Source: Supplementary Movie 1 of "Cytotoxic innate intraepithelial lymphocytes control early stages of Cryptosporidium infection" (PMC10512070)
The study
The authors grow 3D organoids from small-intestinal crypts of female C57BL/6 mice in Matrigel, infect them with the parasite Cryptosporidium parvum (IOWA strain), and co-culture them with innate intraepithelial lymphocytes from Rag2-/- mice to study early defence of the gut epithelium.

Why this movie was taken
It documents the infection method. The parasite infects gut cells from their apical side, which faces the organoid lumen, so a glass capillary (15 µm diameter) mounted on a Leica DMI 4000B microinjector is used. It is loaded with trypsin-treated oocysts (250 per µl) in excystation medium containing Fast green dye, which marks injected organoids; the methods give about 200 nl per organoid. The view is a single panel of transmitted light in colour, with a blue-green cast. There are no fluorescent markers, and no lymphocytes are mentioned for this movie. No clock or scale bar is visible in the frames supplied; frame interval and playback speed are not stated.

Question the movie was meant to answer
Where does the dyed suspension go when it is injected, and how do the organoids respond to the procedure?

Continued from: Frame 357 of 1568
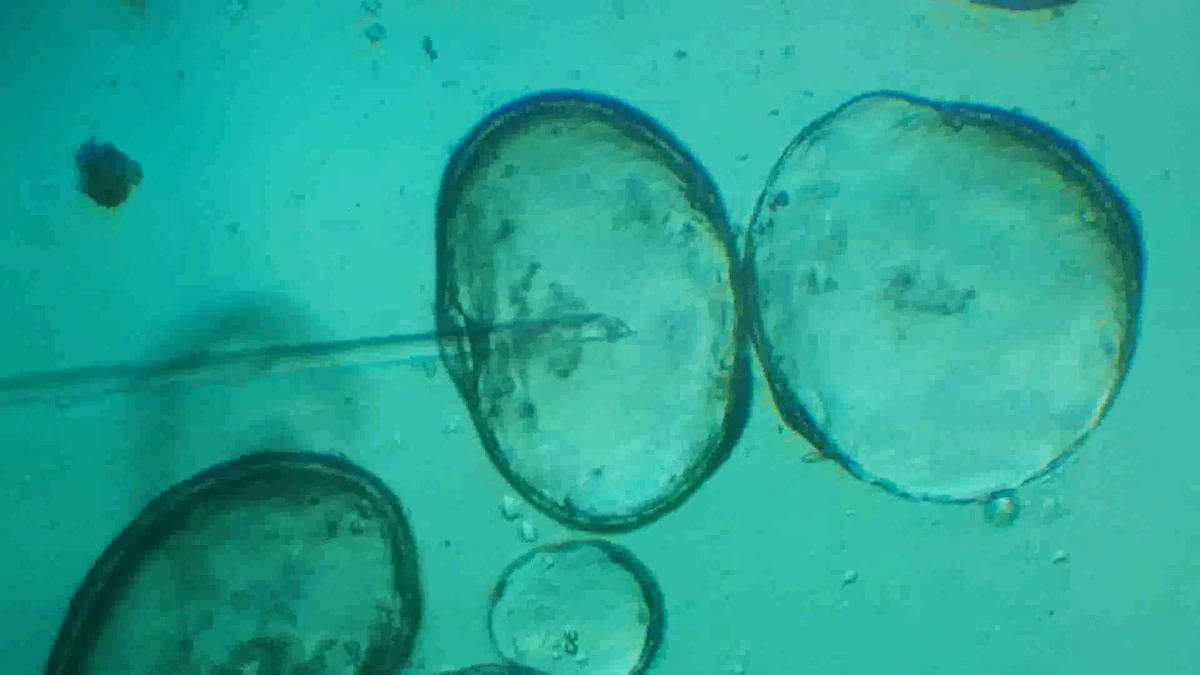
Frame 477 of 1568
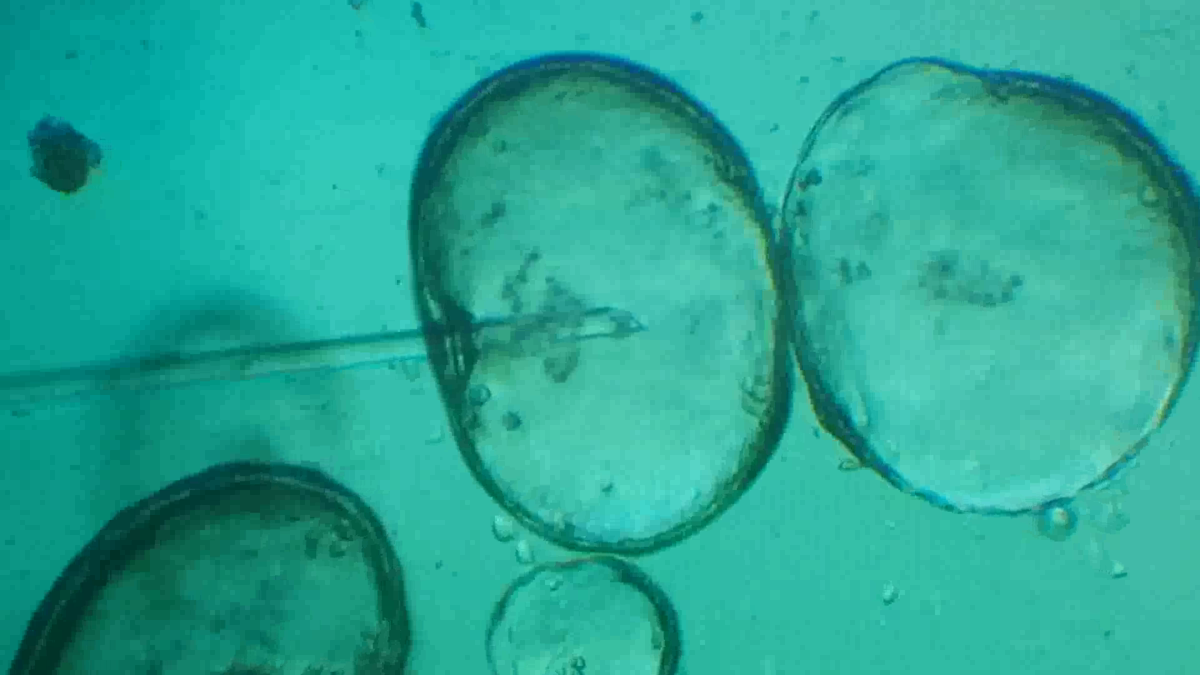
The pierced organoid now swells, which suggests that fluid is being pushed through the capillary into the lumen. Its shape holds steady for about the first half of the interval, then both the near and far walls move outward around a nearly stationary tip. After allowing for a late increase in magnification, the organoid is roughly a tenth wider along the capillary and slightly longer crosswise. Relaxation at constant volume should have shortened it crosswise, so a net gain of luminal fluid is the better explanation; epithelial secretion is unlikely to start so abruptly.

The thin epithelium stretches smoothly, and no outflow shows at the puncture. A dark cuff now points inward around the shaft, replacing the outward pucker, probably because the rim grips the glass while the wall bulges past it.

The clumps near the tip are not swept away, so flow is probably gentle. The lumen shows no clear dye plume, perhaps because the dye is dilute against this background, so oocyst delivery is likely but not directly seen.

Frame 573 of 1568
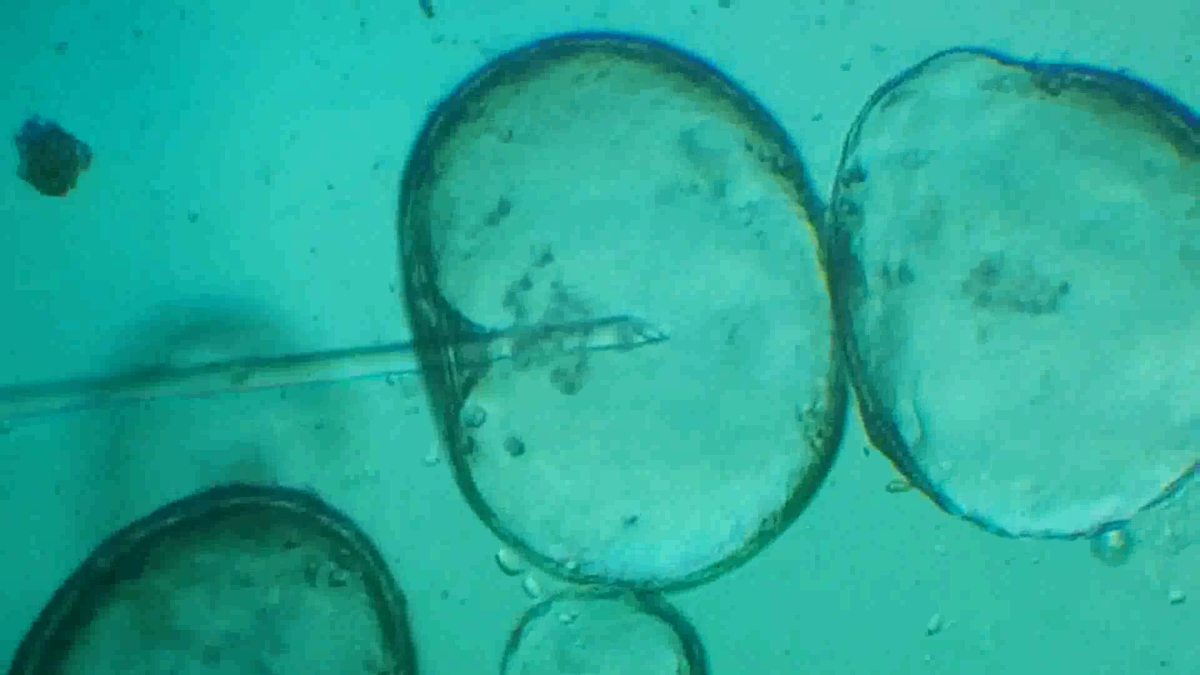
The organoid keeps inflating, which strengthens the case that the capillary is still delivering suspension into the lumen. The view enlarges by several percent, judged from matrix debris and the small organoid below, but the injected organoid outgrows that: it gains roughly a tenth in width along the capillary and less crosswise. Both near and far walls move away from the tip, so lumen is being filled, not just reshaped.

The epithelium accommodates the volume by stretching smoothly, probably through flattening of cells held together by their junctions. Its far side presses along a longer stretch of the neighbour, whose wall flattens in turn. At the puncture the inward cuff broadens into a cone, consistent with a rim held on the glass while the wall around it bulges out. Continued swelling means inflow exceeds any leak.

The luminal clumps still stay beside the shaft, so flow remains gentle. No dye boundary is distinct, and oocysts cannot be resolved, so their arrival at the apical surface is inferred.

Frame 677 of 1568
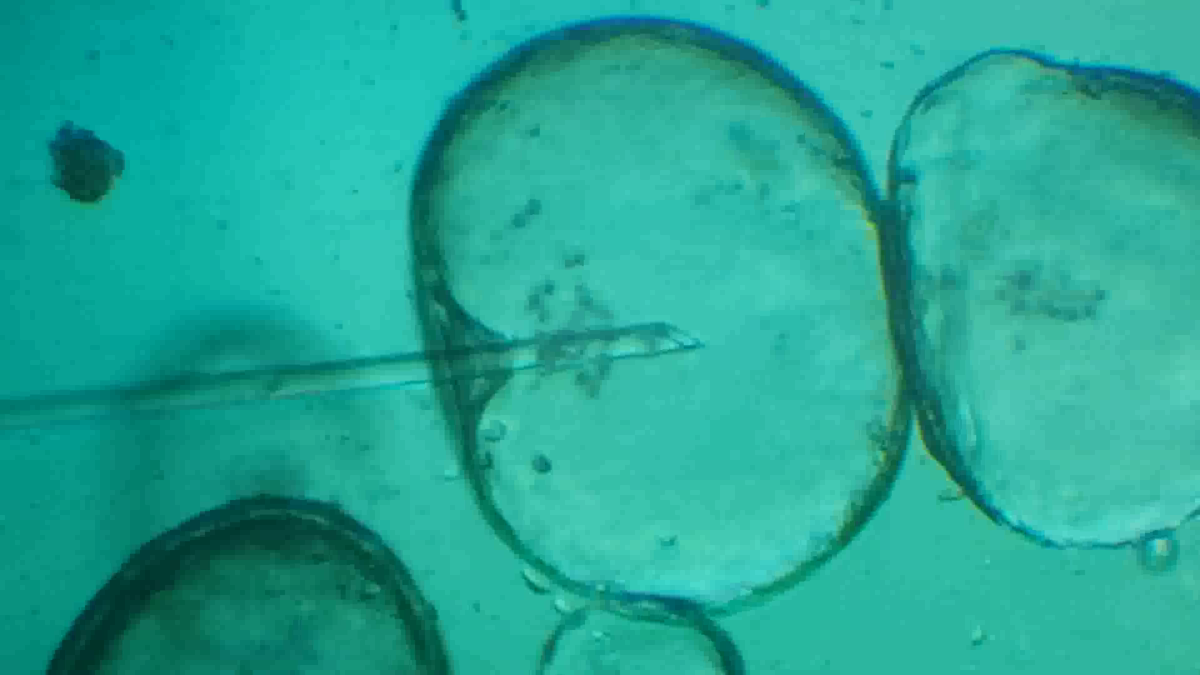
The injected organoid goes on swelling fairly steadily, and its lumen now gives the first hint of dye. Magnification barely changes this time, since the small organoid below keeps its size, yet the injected one gains roughly an eighth in width along the capillary and about half that crosswise. Both walls move away from a stationary tip. Its lumen also becomes more evenly tinted than the neighbour's, as expected if Fast green enters and mixes, although the contrast is slight and uneven lighting could contribute.

The far wall pushes the neighbour's near wall inward, and the contact lengthens and flattens, so pressure in one lumen deforms another closed sac without visible rupture. At the puncture, the cone lengthens as the surrounding wall bulges back along the shaft, which shows that the rim still holds the glass. No outflow is visible.

The clumps drift only slightly, so flow stays gentle. If oocysts travel with the dye, they probably now share the lumen with the apical membrane, but none can be resolved.

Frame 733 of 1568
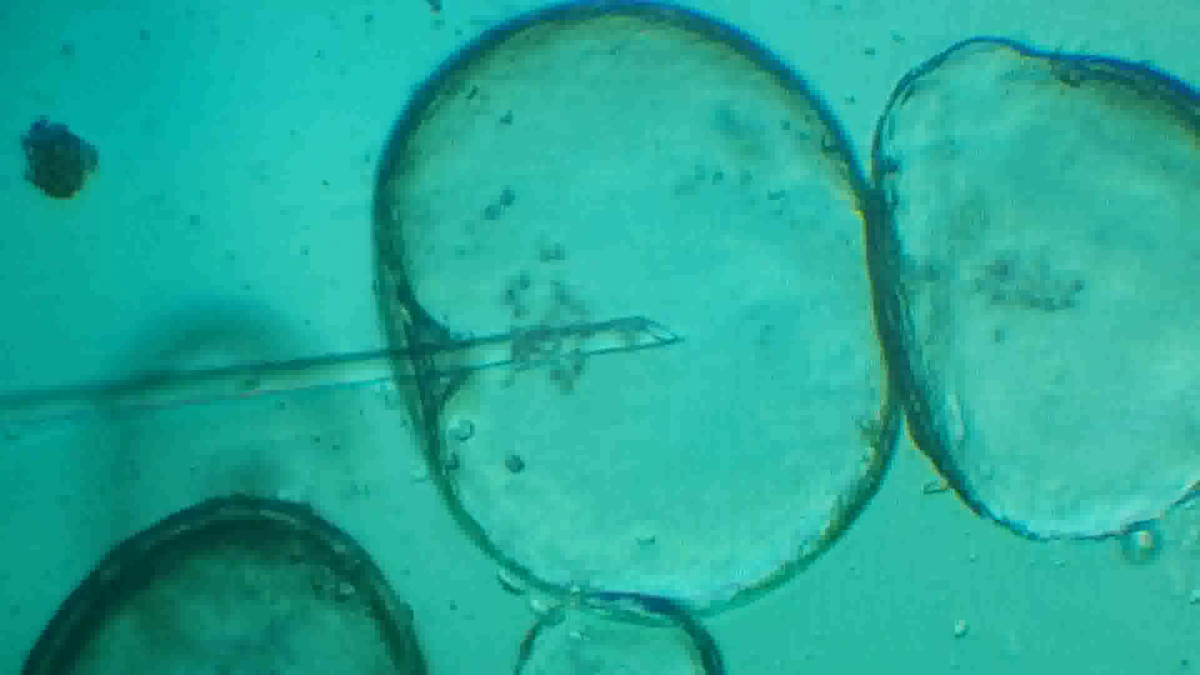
The injected epithelium keeps stretching, but its grip on the capillary is now giving way in part. Allowing for a slight enlargement of the view, the organoid gains about 4–5% in width along the capillary and little crosswise. Inflow therefore probably continues, perhaps somewhat more slowly per frame than before.

The inward cone around the puncture shortens, mostly in the middle of the interval, and its inner end slides back along the glass while the tip stays nearly fixed. As the wall bulges outward, its pull probably overcomes friction at the rim. I earlier took the rim as held in place, but that hold is only partial. The sheet neither snaps back nor sags, and no outflow is visible, so the rim probably still seals reasonably well.

The neighbouring organoid stays flattened at the contact without visible rupture. The injected lumen keeps a slightly stronger tint than its neighbour's, consistent with Fast green mixing, though without a distinct plume. Its clumps barely drift, so flow remains gentle. Oocysts remain unresolved.

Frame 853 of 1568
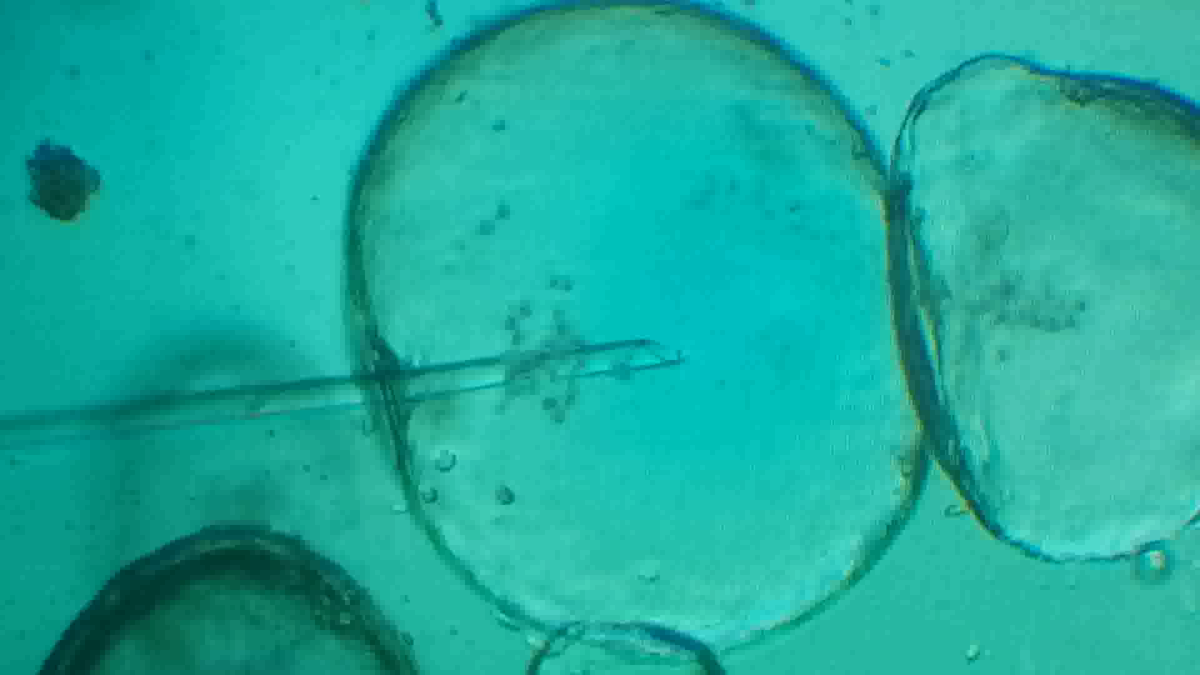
The lumen is now visibly receiving the suspension. Fast green builds from a faint patch just beyond the capillary tip into a broad, soft-edged cloud that reaches toward the far wall, while the tip stays still. The earlier swelling brought only a weak tint, so a dilute or nearly clear column of fluid probably left the capillary first and carried few oocysts. At 250 oocysts per µl, even a full nominal dose of 200 nl would carry only some 50, and a sac this small probably receives much less. None can be resolved, and parasites need not spread as the dye does.

The epithelium takes in the volume by stretching: the organoid gains roughly a tenth in width along the capillary and somewhat less crosswise, denting its neighbour further. The inward cone at the puncture shrinks to a small remnant as the rim slides back along the glass, continuing the partial loss of grip. No dye appears outside the puncture or in the neighbour, so the pierced wall probably still seals well. The luminal clumps behind the tip barely move, which suggests that the jet is weak and directed forward.

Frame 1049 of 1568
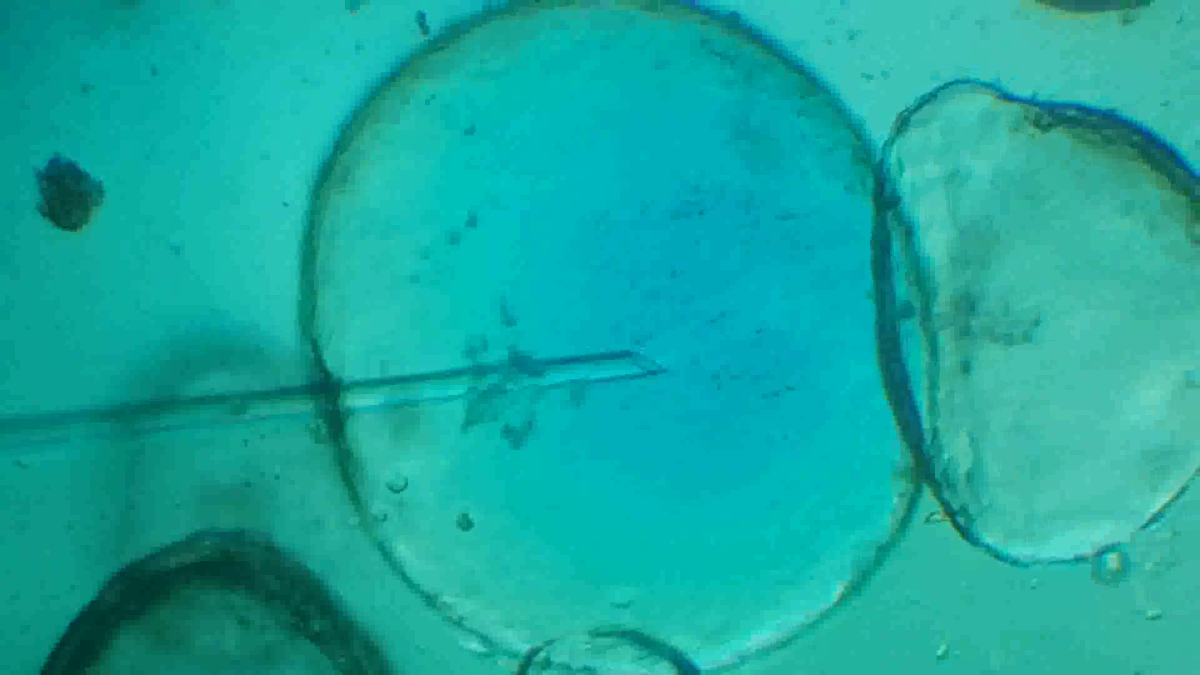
The organoid now holds most of the injected suspension in its lumen. Fast green deepens beyond the tip and spreads back past the shaft, leaving the near side palest, so inflow and mixing probably both contribute. Allowing for a late drop in magnification, the epithelium has stretched by about 8% along the capillary and 5% crosswise. Its puncture cone has vanished as the rim slides along the glass, yet no dye escapes visibly. The gap between its wall and the neighbour's inner outline widens without colouring; this could be a separating contact or overlap in depth.

Fine specks become more numerous beyond the tip and change position, so particles are probably arriving with, or being stirred by, the flow. Some could be oocysts, but cell debris and excystation remnants would look similar. If the visible glass is about 15 µm wide, the organoid is some 350–420 µm across and holds roughly 25–40 nl, about three-quarters of it added since swelling began. At 250 oocysts per µl that would supply fewer than ten.

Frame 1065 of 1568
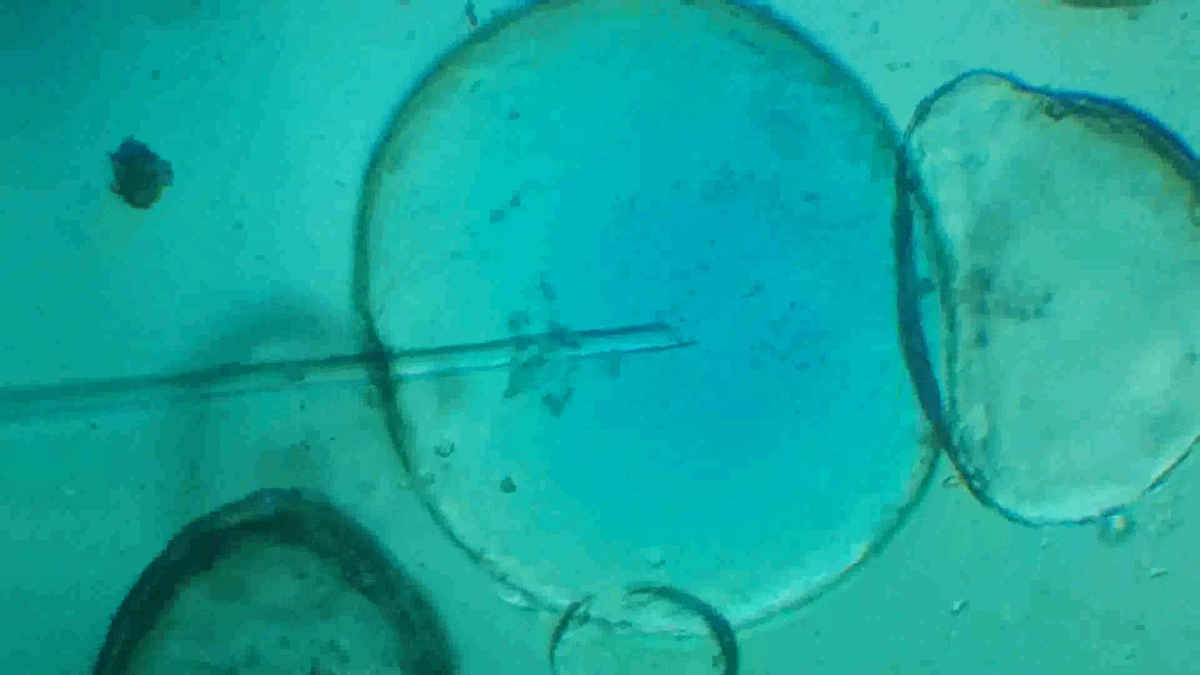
The injected organoid holds its load without any measurable further change. Its outline looks smaller, but matrix debris and the neighbouring organoid draw together by the same 5–6%, so the view is zooming out and the epithelium has not deflated. At the previous average rate, continued inflow would add only about 1% over so few frames, so this interval cannot show whether injection has stopped.

Fast green stays concentrated beyond the tip and palest on the near side. Mixing is therefore still incomplete, and there is no sign of strong stirring. The wall still fits closely around the shaft, with no dye spreading into the matrix or the gap beside the neighbour, which supports a puncture that remains nearly sealed under stretch. The clumps keep their place beside the glass. Fine specks beyond the tip look somewhat different, but a slight focus change could explain that, so fresh particle delivery is not shown.

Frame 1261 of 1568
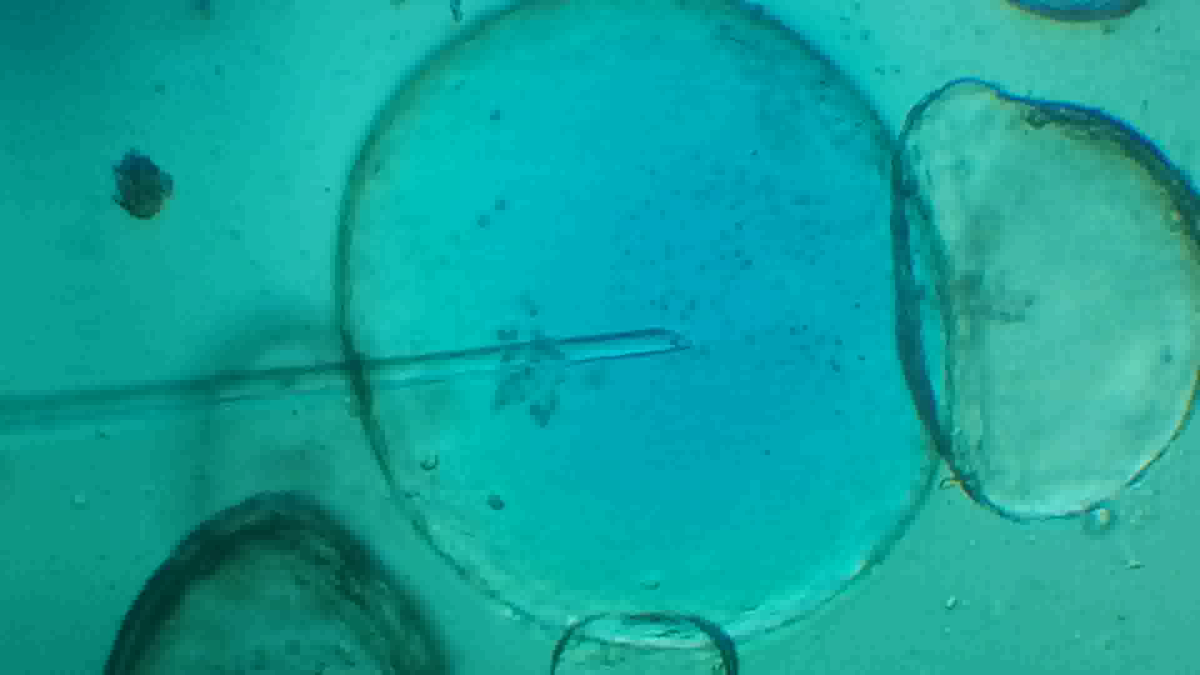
The organoid is still taking up suspension, but more slowly. Allowing for the small uncertainty in magnification, its epithelium has stretched by only about 2–4%, and Fast green has deepened and spread back around the tip, narrowing the pale zone on the near side. Inflow thus continues after the previous pause in measurable change, at a clearly lower growth per frame than earlier.

More fine specks now scatter through the dyed region, by about half again, nearly all on one side of the shaft between the tip and far wall. They multiply gradually while the glass stays fairly sharp, which makes particle delivery more convincing than before, though focus may still contribute. A few dozen specks exceed the handful of oocysts expected for this volume, so many are probably debris or excystation remnants, unless the dose settled or was concentrated in the capillary.

The near wall slides further back along the shaft without an inward cone, recoil or escaping dye, so the puncture probably remains well sealed. The surroundings absorb the push: the small organoid below stays flattened where they meet, and the darker organoid beside the shaft narrows to a blunt peak with a crease along the side facing the injected one. The matrix probably transmits this load, though overlap in depth could mimic part of it.

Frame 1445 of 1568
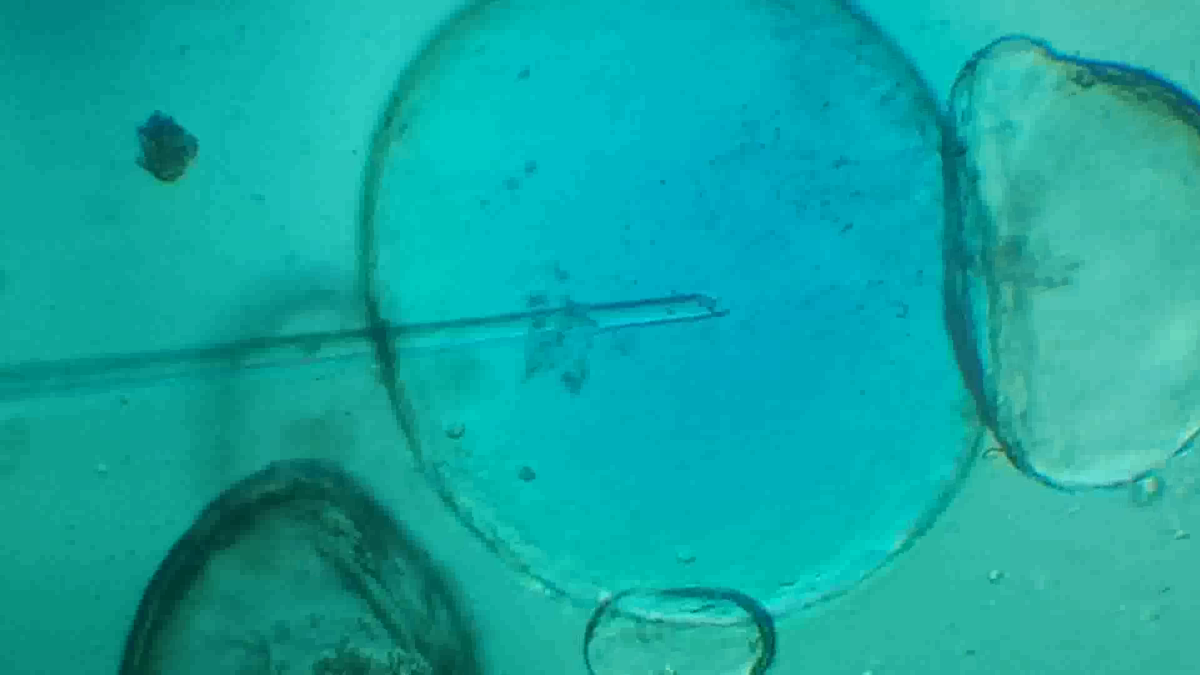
The organoid has almost stopped filling, and its lumen now mainly mixes what it holds. After allowing for a 2–3% increase in magnification, judged from matrix debris, its epithelium has gained at most about 1% in width, within measurement error, against roughly 2–4% over a similar number of frames before. Inflow has therefore probably slowed sharply, because the operator reduced it or because the stretched wall pushes back harder.

Fast green looks more even, with a softer boundary toward the near side, as expected when diffusion and weak stirring replace fresh input. The specks do not follow it: some thirty lie toward the far wall on one side of the tip, while equally dyed fluid on the other side holds only a couple. Shed-cell debris already lay on the speckled side before dye arrived, so part of this pattern may be old material. If some specks are parasites, dye would mark the injected fluid but be a poor guide to where they reach the apical membrane.

The near wall keeps its position on the shaft without escaping dye. The gap beside the neighbour narrows slightly and stays undyed, so the far epithelium probably presses a little closer.

